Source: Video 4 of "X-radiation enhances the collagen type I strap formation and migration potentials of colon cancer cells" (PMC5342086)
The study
The authors expose human colon cancer cell lines (SW480, SW620, HCT116 with and without p53) to 5 Gy of X-rays or to sham treatment, seed them on a collagen type I gel, and examine how the cells adhere, move and interact with the collagen matrix.

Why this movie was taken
It belongs to the time-lapse series used to follow single-cell behaviour and changes in the collagen. If it is Video 4, the cells are HCT116 p53+/+ after 5 Gy. Phase contrast, single panel, greyscale, no fluorescent marker; cells or edges that strongly shift the light appear bright with halos. The methods give a 10x objective, 37°C, filming begun 30 min after seeding and one image every 2 min; the list gives 6 h for this video, which does not match its 301 frames at that interval, so the frame timing is uncertain. No scale bar or clock.

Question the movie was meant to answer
How do irradiated cells behave on the collagen matrix over time, individually and relative to their neighbours?

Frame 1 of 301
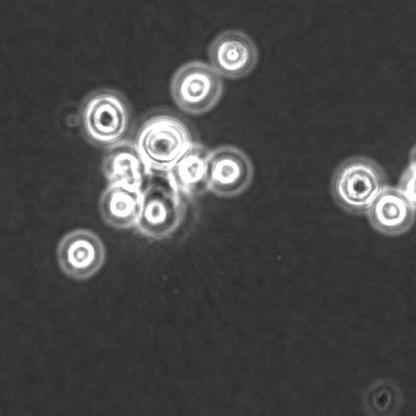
These are probably HCT116 colon cancer cells with intact p53, irradiated with 5 Gy, detached and freshly seeded on a collagen type I gel. In other work, such epithelial cells grip fibrillar collagen mainly through integrins such as α2β1, then use actin polymerisation to push out protrusions and myosin II to pull on the fibres, while E-cadherin holds neighbours together. X-rays break DNA, and p53 can respond by arresting the cycle or triggering death. Over hours, the movie can test whether damaged cells still attach, spread, move and cohere.

At the start most cells have hardly spread, but the compact group already seems to hold the matrix. Nearly all are spheres with strong phase halos, the shape cortical tension gives a cell before adhesions flatten it. The exception is a dark, granular area in the middle of the group, probably part of a flatter cell. Faint streaks radiate from the group into the gel for several cell diameters, well beyond the halos and without a match around the other cells, as expected if traction has drawn collagen fibres into line. Most cells touch: the compact group, a pair above it and a second group at the field's edge, with one cell alone. Contact may reflect incomplete dissociation or settling together, so it does not prove junctions. A small body beside one outer cell could be a bleb or a fragment; no death is demonstrated.

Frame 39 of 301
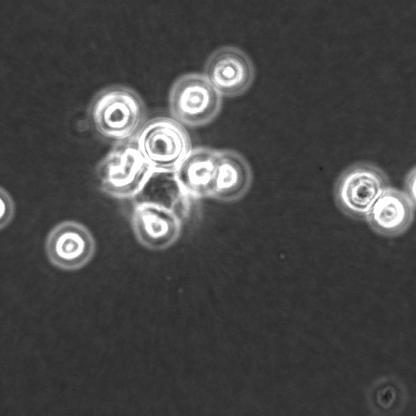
The compact group is pulling the collagen in around itself, although only one of its cells looks flat. A dark, granular body widens among its neighbours late in the interval, probably because integrin adhesion and actin protrusion now outweigh cortical tension there. The bright, rounded profile at its lower edge dims meanwhile. It may be the thick part of the same cell flattening, or a separate cell being covered as the lower-left cell slides beneath it; phase contrast cannot separate these.

The gel itself closes on the group: its faint texture on opposite sides comes together by about a fifth of a rounded cell's diameter, steadily and from all directions, once the slight shared drift is allowed for. Myosin II in the adherent cell is the likely motor. The upper pair, the upper-left cell and the outer right-hand cell move closer too. Because they remain round, they are probably carried at least partly by the collagen, with E-cadherin contacts as a further possible pull. The lone cell instead moves away from the group, toward a cell entering the field, so it also moves independently. No irradiated cell visibly dies or divides.

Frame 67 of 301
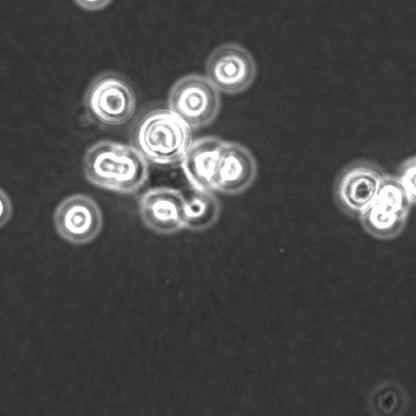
The group loosens its hold and the collagen relaxes. Early in the interval the granular sheet in the middle fades to a smoother area while the gel around it moves outward, then drifts further out until the earlier inward pull is undone. Partial release of the flat cell's adhesions under actomyosin tension would explain both. A rounded body with a dark crescent emerges beside the lowest cell, where a rounded profile had dimmed before; it is either a cell coming out from beneath its neighbour or part of the flat cell rounding up.

The gathering becomes mixed: the upper-left cell separates, the top cell meets the upper pair, the lowest cell moves inward and the lone cell turns back toward the group. Some of this parting may be passive riding on the relaxing gel. Contacts therefore remain exchangeable, not a firmly sealed epithelium.

Near the field edge a round cell lengthens and becomes two-lobed over about four frames. An anaphase cell being constricted by its actomyosin ring would look like this, but so would two stacked cells toppling sideways. The left-hand cell of the main group also becomes dumbbell-shaped, more slowly and while turning, and the same two readings fit. Division after 5 Gy is thus possible but not shown.

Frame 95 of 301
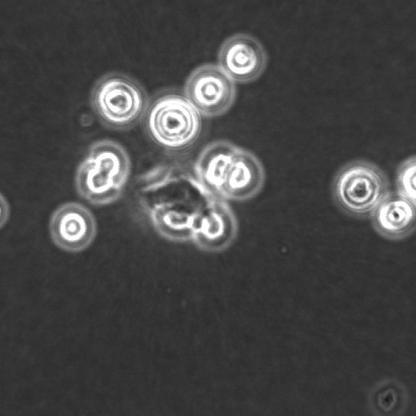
One cell in the middle of the group is spread, and the contacts around it are giving way. Its dark, granular body widens among its neighbours and raises a taut bright edge, then parallel bands appear beside the upper cell as its own upper edge pulls clear. The bands could be collagen drawn into tensed bundles, or membrane folds and retraction fibres. By the end, the spread cell sits beside the two lowest cells, with gaps above and to its left.

Actomyosin pull probably exceeded adhesion there, and the gel reports it: the collagen moves outward in small, sudden steps, one of them as the upper edge comes free. The left-hand doublet then swings round sharply, as if freed from a tether. The upper cells, still round, link into a chain of four, so the cluster loosens and reorganises rather than compacting.

Near the field edge, the two lobes become one round body within about three frames. That fits one of two cells rolling over the other better than division, though failed cytokinesis is not excluded. The left-hand doublet still has not separated.

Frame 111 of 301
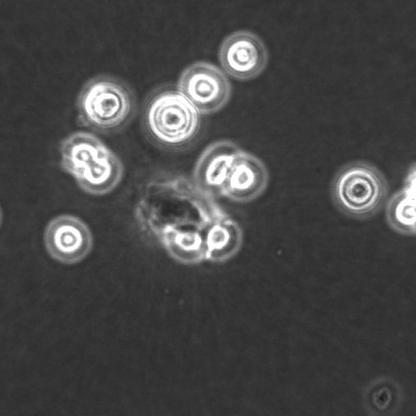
The spread cell reworks its edge and partly lets go of the collagen. Its dark, granular body stays flat, but the parallel bands beside the upper cell last past mid-interval and then dissolve within about three frames into a ragged, lacy rim around most of the cell. At that moment the surrounding gel steps outward, undoing a slight inward pull earlier in the interval, so an edge under load probably slipped. The bands may thus have been tensed membrane folds or stretched fibres that slackened; the frames do not decide between them. The lacy rim fits ruffles built by actin. The two lowest cells stay attached and shift outward with it, farther than the slight shared drift, so this small unit moves together.

Elsewhere, contacts keep opening. The upper-left cell leaves the chain of four, and near the field edge a cell pulls away from its larger neighbour. The left-hand doublet keeps turning steadily, away from the spread cell, which fits active movement better than tether recoil alone. Small bulges appear on its outer side, probably blebs driven by cortical contraction; they do not by themselves indicate death. It remains unseparated, favouring two adherent cells over division.

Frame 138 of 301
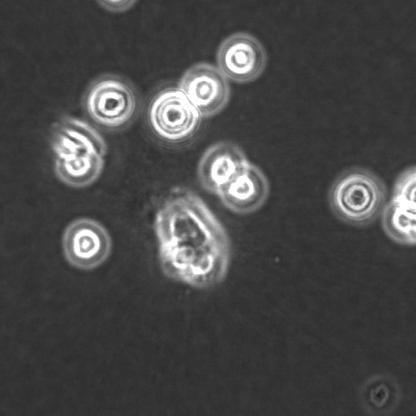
The spread cell pulls hard on the collagen, then slips. For most of the interval it stays broad while the gel closes in on it from every side, opposite sides approaching by about a quarter of a rounded cell's diameter, so myosin-driven traction is passing through its adhesions into the fibres. Late in the interval its edge facing the upper cells withdraws within one frame and the gel steps back outward. Adhesions there probably failed together under that tension. Faint specks mark the vacated place, perhaps retraction remnants or disturbed collagen.

The spread cell and the two lowest cells are now one compact, elongated unit. The two keep rounded profiles beneath a shared rim; E-cadherin-mediated compaction could do this, but the spread cell may simply overlap them, and phase contrast cannot show engulfment or fusion.

In the left-hand doublet, parallel bands develop over the upper partner while the lower stays round. They could be folds on a partner starting to spread, or phase fringes from one cell lying over the other. The lone lower-left cell moves toward the unit, still rounded and probably in part carried by the tightening gel, whereas most upper cells barely change. Engagement with collagen thus remains cell-specific after irradiation.

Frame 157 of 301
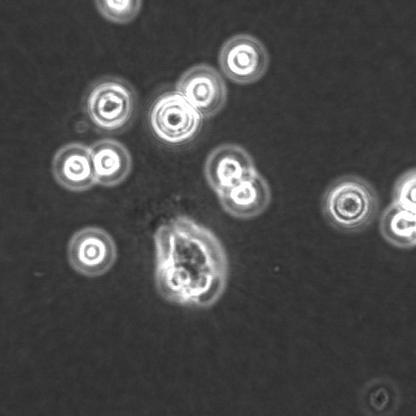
The spread unit is now crawling as one, away from the upper cells. Its front advances by over half a rounded cell's diameter and its rear shortens in steps, the clearest of them late in the interval, carrying it beyond the small drift of its neighbours and leaving a grainy patch that persists on the vacated gel. The gel tightens slightly beforehand and eases as that step occurs, which supports actin protrusion ahead and myosin-driven release behind. The patch could be retraction remnants or rearranged collagen; faint streaks ahead of the unit hint at traction on fibres. Two rounded profiles stay distinguishable beneath the shared rim, so fusion is less likely than overlap or close adhesion.

The left-hand doublet resolves abruptly near mid-interval: over about three frames the banded upper partner swings from above its neighbour to beside it, and both are now smooth, round and still touching. The partner was thus probably tilted or partly overlapping rather than spreading, with phase fringes contributing to the bands. The small pale body beside the upper-left cell becomes clear again as the doublet moves off it; it was there from the start and is probably a fragment or debris. Most other cells remain round.

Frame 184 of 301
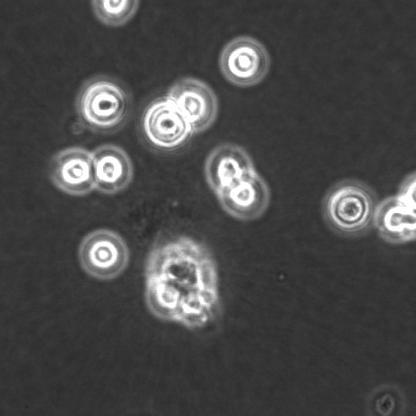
The spread unit keeps crawling away from the upper cells, in steps that tug on the collagen. Its rear first stays drawn out as a tapering tail while the gel is slowly pulled in along its path. Then, late in the interval, the tail shortens within one frame, by about half a rounded cell's diameter, into a rounded end, and the gel ahead and behind springs apart slightly. Rear adhesions evidently held against myosin tension and then released together. The front has meanwhile advanced by about two-thirds of a cell diameter, and by the end an irregular lobe with a faint dark fringe juts from it, possibly a new protrusion. The grainy patch stays on the gel as the unit leaves it, so it is deposited material or altered collagen, not cell body.

The lone cell closes much of its gap to the unit while remaining round, and the gel does not carry it there. Guidance by strained collagen could explain this, but so could independent movement.

Contacts among the rounded cells are still changing: the left-hand doublet overlaps, then returns side by side, supporting tilting rather than division. In the upper chain, one pair tightens as the outermost cell is left behind. Near the field edge, a cell meets its larger neighbour again. No irradiated cell clearly divides or dies.

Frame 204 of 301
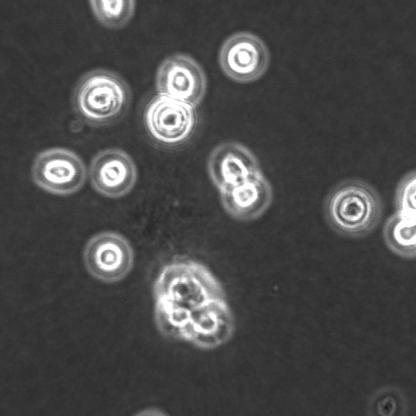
The left-hand doublet comes apart, and one partner does the pulling. Its outer cell draws out into a spindle pointing away from its neighbour, holds that shape while the contact narrows, then detaches and shortens to an oval by the end. This suggests the outer tip gripped the collagen and actomyosin tension overcame a weak, probably cadherin-based, contact. The inner partner stays round and barely moves, so this is again two adherent cells parting, not division.

The spread unit stretches along its path, then its rear draws in abruptly and it advances again. The gel around it eases outward in small steps as it does so, fitting repeated slipping of loaded adhesions. Two rounded profiles at its front become clearer, further weakening fusion or engulfment. The grainy patch now extends along more of the vacated track, consistent with retraction remnants or remodelled collagen. The lone cell no longer closes on the unit, which weakens guidance by strained collagen.

Other contacts differ: one upper cell pivots round its partner without letting go, while the cell near the field edge separates again from its larger neighbour.

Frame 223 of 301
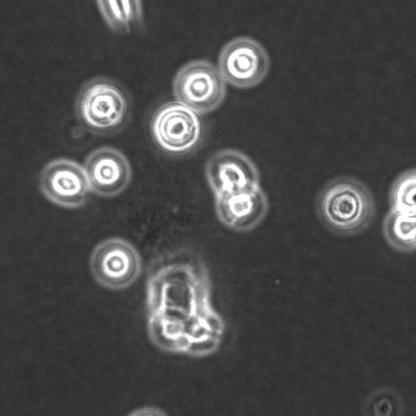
The spread unit has stalled and is re-engaging the collagen at its former rear. Its front creeps on early and then hardly advances, while the flat cell at the back lengthens into a dark, straight-sided body between bright edges, and a hazy fringe builds up behind it toward the old track. Renewed actin protrusion there, with tension along the body, would explain this; retraction fibres are an alternative. The two round profiles remain distinct in front, with small, bleb-like bulges on one.

The gel gives way to that pull: its texture closes on the unit from both sides and from above, slowly but throughout the interval. The upper cells and the patch shift slightly toward the unit with it. A right-hand cell moves inward much farther than the gel around it, so it is also moving independently. The lone cell, still round, nearly closes its gap, probably in part carried by the gel.

The left-hand doublet's outer cell returns and re-contacts its partner. In the upper chain, a cell rolls round its partner until it touches another, so contacts stay reversible.

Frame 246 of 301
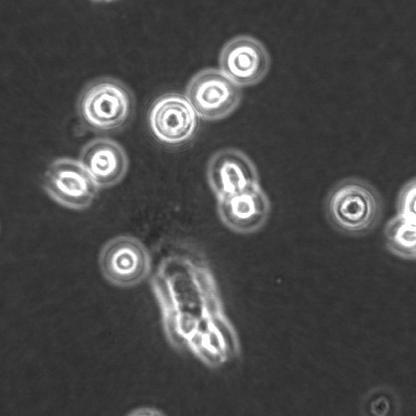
The spread unit stretches, mostly at its front, and one of its passengers now takes part. The front right-hand profile stays round until mid-interval, then loses its bulges and lengthens into a spindle lying along the unit's axis. It has probably gripped the collagen and polarised, with actin protrusion at its tip, though being drawn out by the flat cell would look similar. Meanwhile the flat cell's rear and hazy fringe hold their place near the old track and the whole unit narrows, so opposing grip at the two ends probably holds it under tension.

The collagen keeps taking up load. Early in the interval the unit slips briefly and the gel steps outward, but the gel then closes in again, mainly from the side of the lone cell, and ends more drawn in than it began. The right-hand cell moves outward against this, so its movement is independent. The lone cell, still round, reaches the unit's flank; a junction is not shown.

The left-hand doublet's outer cell elongates again and its inner partner shifts round its flank, while the middle cell of the upper chain pivots to straighten the chain. Both groups keep contact, so their attachments allow rearrangement.

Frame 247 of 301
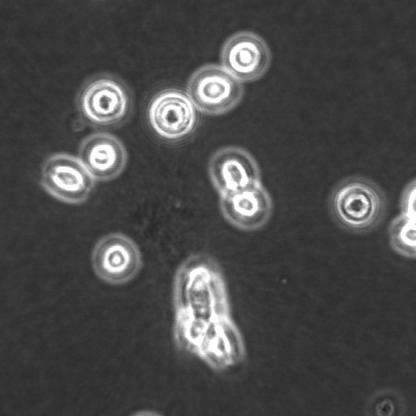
The spread unit has lost its rear grip, and the collagen springs back. Within one frame its hazy fringe vanishes, the flat cell's rear withdraws by more than half a rounded cell's diameter to a bright, rounded end and the unit swings straighter, while its front stays put or edges slightly forward. Rear adhesions or the fibres they held probably failed together under actomyosin tension. In other cells on deformable fibres, adhesion failure likewise releases stored elastic energy as a sudden matrix recoil (PMC6414652).

The surroundings report the released load. The lone cell and left-hand doublet shift left, the upper cells and grainy patch move up, and the right-hand cells and isolated speck move right, all away from the unit, and the gel texture between them moves the same way. The lone cell, nearest, moves most, by about a third of its diameter. Stage drift would carry everything one way, so elastic recoil fits best, with the rounded cells riding passively on the gel. Much tension had evidently been stored, and one irradiated unit can strain collagen at least six cell diameters away.

The lone cell separates cleanly, showing no firm junction. The front spindle stays elongated, so it may still be gripping.

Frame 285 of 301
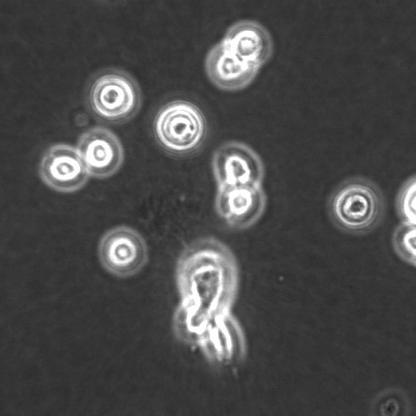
The spread unit grips the collagen again after its recoil and repeats the cycle of reach and release. Its flat cell soon lengthens toward the old track and builds another hazy fringe, probably actin-driven protrusion making fresh integrin contacts. Late on, the fringe gives way to a broad, smooth dome without a large withdrawal, so the unit edges slightly backward overall and makes no forward progress. The front spindle rounds up mid-interval, then re-elongates into parallel streaks with specks and fine strands beyond its tip, so its earlier grip was temporary. The strands may be retraction fibres or pulled collagen.

The gel goes on easing outward for a few frames, as a viscous or slipping network would after its sudden recoil, and then is slowly drawn in again as the flat cell re-extends. This second loading is weaker than the tension just lost. The grainy patch and lone cell shift only modestly.

The upper chain breaks early: its middle cell leaves the left-hand partner and tucks against the outermost cell. The left-hand doublet's outer cell rounds up while keeping contact. No irradiated cell clearly divides or dies, and most still do not spread.

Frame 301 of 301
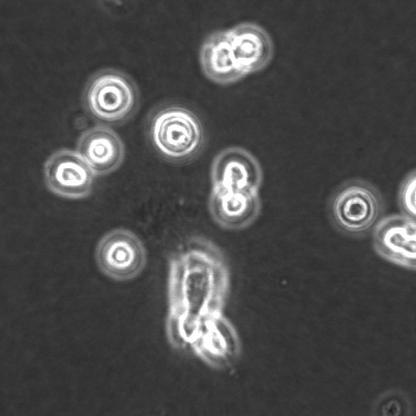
The spread unit ends still anchored to the collagen but without travelling further. The flat cell's smooth rear dome narrows early and becomes an angular corner, and by the end it carries a faint hazy fringe while its sides straighten, probably because actin protrusion is being renewed and the body is under tension. At the front, the spindle first lies out obliquely, then shortens and broadens into an oval while specks stay beyond its tip. Its grip has probably failed again, and the specks fit retraction remnants. As the dome narrows, the gel steps outward a little, far less than in the large recoil, and then creeps in again, so load is still being stored and shed on a small scale.

The rounded cells keep exchanging positions: the outermost upper pair rolls side by side, and the left-hand doublet's outer cell slides round its partner and becomes oval. Near the field edge, a two-lobed body moves inward, perhaps overlapping cells or a dividing one.

Most of these cells never spread, and none clearly dies. Most sham-treated HCT116 cells in the same study's control film also stay round, so weak engagement need not be an effect of radiation.

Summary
These cells, probably HCT116 p53+/+ after 5 Gy, would need integrin grip, actin protrusion and myosin tension to engage collagen. Timing is uncertain (6 h as listed would mean 1.2 min per frame, the stated 2 min would mean 10 h), so I give frames. At frame 1 nearly all cells are round and touching, with one partly flat area among them and streaks radiating into the gel. The group draws the gel in to frame 39, then lets it relax by frame 67. By frame 95 one cell is clearly spread and the contacts around it are opening. It carries two attached cells along, pulls the gel in strongly until about frame 130, snaps in its trailing edge and crawls away by frames 157–184, leaving a persistent grainy patch. It then stalls (frame 223), reloads the gel and stretches, while one attached cell elongates (frame 246). Between frames 246 and 247 its rear withdraws and cells, specks and gel texture all spring outward. It then protrudes and retracts with no net advance to frame 301. The other cells stay mostly round, repeatedly parting, rolling and re-contacting; none clearly dies or divides.

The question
The movie answers this partly. Individually, the cells behave very unequally: one spreads and travels and one of its companions polarises intermittently, while most remain round (frames 95, 184, 246, 301). Relative to neighbours, the travelling unit stays together, but contacts among round cells are reversible: the left-hand doublet and upper chain repeatedly rearrange (frames 184, 246, 301). The best evidence for interaction with the matrix is the movement of the gel itself: slow inward pull (frames 1–39, 111–130, 204–246) and sudden release, largest at 246–247. The movie alone cannot show whether radiation causes any of this. In the study's sham film of the same line most cells also stay round, whereas several spread in the 5 Gy film, but these are single fields with different cell numbers and no p53-null comparison.

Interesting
1. The spread unit moves by load and release. Gel movement reverses outward in small steps as its edges or rear slip (frames 106–107, 130–131, 177–178), and once strongly (246–247). This resembles the stretch-and-recoil 'slingshot' migration described in fibroblasts on deformable fibres (PMC6414652), although here the large recoil yields little forward travel. Round cells partly ride on the gel, so tracking could overstate their motility. Confident that the gel moves, less so of the forces. Test: embed beads, check timestamps, map displacement by traction microscopy, and inhibit myosin with blebbistatin.

2. The grainy patch persists on the vacated track from frame 138 to 301. It could be retraction remnants, secreted material or remodelled fibres. I am confident that it persists, unsure of its composition. Test: collagen reflection or second-harmonic imaging, a membrane dye, integrin staining and a protease inhibitor.

3. Two cells travel with the spread cell, and one elongates clearly only near frame 246. The spread cell may act as a leader, carrying neighbours and later prompting one to grip. Low confidence, since overlap or passive stretching looks similar. Test: mosaic membrane and E-cadherin labelling in confocal stacks, E-cadherin or α2β1 blocking, and γH2AX staining to ask whether the spread cell differs in DNA damage, against sham controls.

